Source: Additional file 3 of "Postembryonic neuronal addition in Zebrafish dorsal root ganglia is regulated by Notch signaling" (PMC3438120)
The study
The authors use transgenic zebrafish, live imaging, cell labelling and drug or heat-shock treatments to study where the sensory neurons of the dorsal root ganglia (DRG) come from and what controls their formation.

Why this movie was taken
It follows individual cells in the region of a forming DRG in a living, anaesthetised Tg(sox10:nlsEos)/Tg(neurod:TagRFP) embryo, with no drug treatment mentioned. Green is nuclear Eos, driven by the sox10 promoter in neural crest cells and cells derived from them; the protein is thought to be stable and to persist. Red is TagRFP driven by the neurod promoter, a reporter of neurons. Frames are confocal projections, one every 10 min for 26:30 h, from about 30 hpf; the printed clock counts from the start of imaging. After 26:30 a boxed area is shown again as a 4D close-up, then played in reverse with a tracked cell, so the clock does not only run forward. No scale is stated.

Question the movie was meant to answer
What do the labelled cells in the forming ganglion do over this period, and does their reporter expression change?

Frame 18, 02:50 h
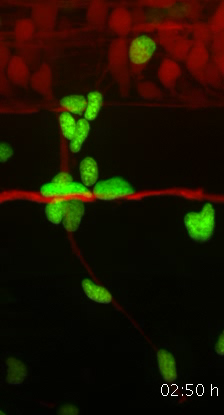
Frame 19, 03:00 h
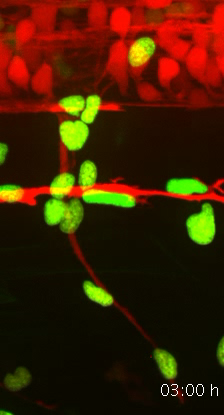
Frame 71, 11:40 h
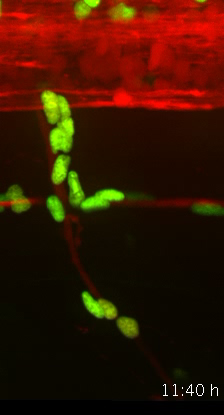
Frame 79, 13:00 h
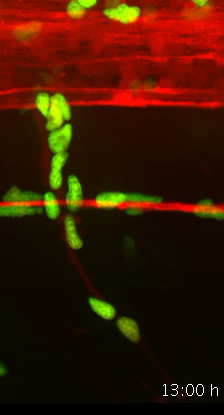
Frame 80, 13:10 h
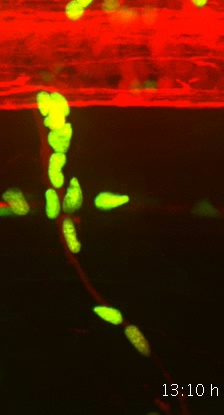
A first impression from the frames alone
The future neuron stops dividing while fellow ganglion cells, possibly including its sister, divide again about 9.5 h later. Seen: a ganglion nucleus divides by 00:50; at 10:10 and 10:20-10:30 two of the few ganglion cells divide while the uppermost one does not. The upper cell later carries the higher red-channel signal. The authors' reverse track leads from the neuron into one 00:50 daughter. Inference: the 00:50 division could be asymmetric in fate, one daughter becoming a postmitotic neuron about 11 h before obvious TagRFP and the other staying a progenitor. The sister is not followed through the crowded 04:10-06:00 period.

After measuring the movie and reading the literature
Neuron's sister cell probably divides again; neuron doesn't
In one forming fish sensory ganglion, a precursor splits in two; one daughter shows no further division and becomes the neuron, while its sister probably, but not provably, divides again about nine and a half hours later, as a neighbouring cell also does.

What cannot be tested comes first: the sister cannot be followed in 4D from these projections, no cell-cycle marker is present, and no other movie shows both sisters and neurons. Everything below is one sister pair in one ganglion.

A dorsal root ganglion begins as a short column of neural crest cells beside the spinal cord. The authors followed one neuron backwards to a cell that divided at 00:50. What happened to the other daughter?

The divisions are real. At 00:50 two compact plates part; the authors' track goes to the upper-right daughter. At 10:10 the second nucleus from the top is in anaphase and at 10:20-10:30 a lower one divides. A third divides at 14:40. The neuron itself shows no mitosis in the frames to 26:30, although saturation limits the later ones.

The 10:10 divider is the old uppermost cell, not the sister; the two changed places with the neuron-to-be around 05:50. The sister is the better candidate for the 10:20 division. It was brighter than its lower neighbour before saturation, and red crosstalk keeps the brighter side in the expected place in 9 of 9 frames of a first merge. In a second merge the evidence is divided. The bright side is upper until 09:20, undecided at 09:30, and lower at 09:40. The lower nucleus then divides, and its condensation alone could have brightened it. On the other side, the upper nucleus drops to the level that the dim partner had before, as expected if the two swapped places. I put the sister as the 10:20 divider at 0.65. Without the swap, it may be the 14:40 divider.

Reporter timing is weak. Gain steps at 03:00 and 13:10 create sudden yellowing, and early red-to-green ratios are equal in all four nuclei, so the caption's RFP by 0:40 is probably crosstalk.

The unequal outcome is partly seen and partly inferred; its cause is untested. A neighbour outside this pair also kept cycling, so later selection of one neuron among cycling progenitors explains the data as well as an asymmetric division.

The paper reports the first division, says neurons do not divide, and finds mixed neuron/non-neuron pairs in 6 of 66 labelled cells at 4-6 days. Crest tracking elsewhere describes symmetric division of DRG-forming followers. What remains new is one probable embryonic case with its interval: a modest addition to a known kind.

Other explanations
1. No swap in merge 2: the sister is the upper partner, not the 10:20 divider (about 0.25). For: bright side is still upper at frame 57, and condensation can brighten the lower nucleus. Against: upper level falls to the dim partner's value. The upper nucleus is the likely 14:40 divider, so the sister would then still divide, later; but the 14:40 divider could instead be a daughter from 10:20.
2. The neuron track swaps U and N at frames 26-36 (about 0.07). Against: bright/dim pair followed at frames 33-37 and the authors' 4D track. Under a swap N would have divided at 10:10.
3. About mechanism, not lineage: progenitors all cycle and one is later selected as the neuron. Fits all data at least as well as an asymmetric division, because U, not a daughter of the 00:50 division, also keeps cycling.
4. Display artefact: cannot make mitoses, but does make the apparent red onset at 13:10.

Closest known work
Nearest: PMC3438120 (opened): same movie, same first division; non-dividing neurons; mixed neuron/non-neuron clones at 4-6 dpf (6 of 66). Left as new: at about 31-41 hpf the sister of an identified neuron probably divides again. PMC9214262 (opened, passages): live tracking of zebrafish trunk crest; leaders divide asymmetrically, DRG-forming followers symmetrically in size and migration; by 36 hpf one lateral DRG cell begins neuronal differentiation while others become glia. The returned passages do not follow a neuron's sister to another division. PMC5333849, PMC6489353, PMC3110555: search abstracts only, Sox10/Notch control of neuron-glia balance.

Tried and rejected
Dating TagRFP onset: rejected (two gain steps, saturation, crosstalk). Automatic watershed through the merges failed; replaced by eye tracking and a brightness-gradient test, which separates the partners in some frames only. Sister as the 10:10 divider: rejected, that nucleus is U. Repetition in S1 and S2: not possible. 'All fellow cells divide' was not kept: only three upper mitoses were counted and lower column cells were not scored.

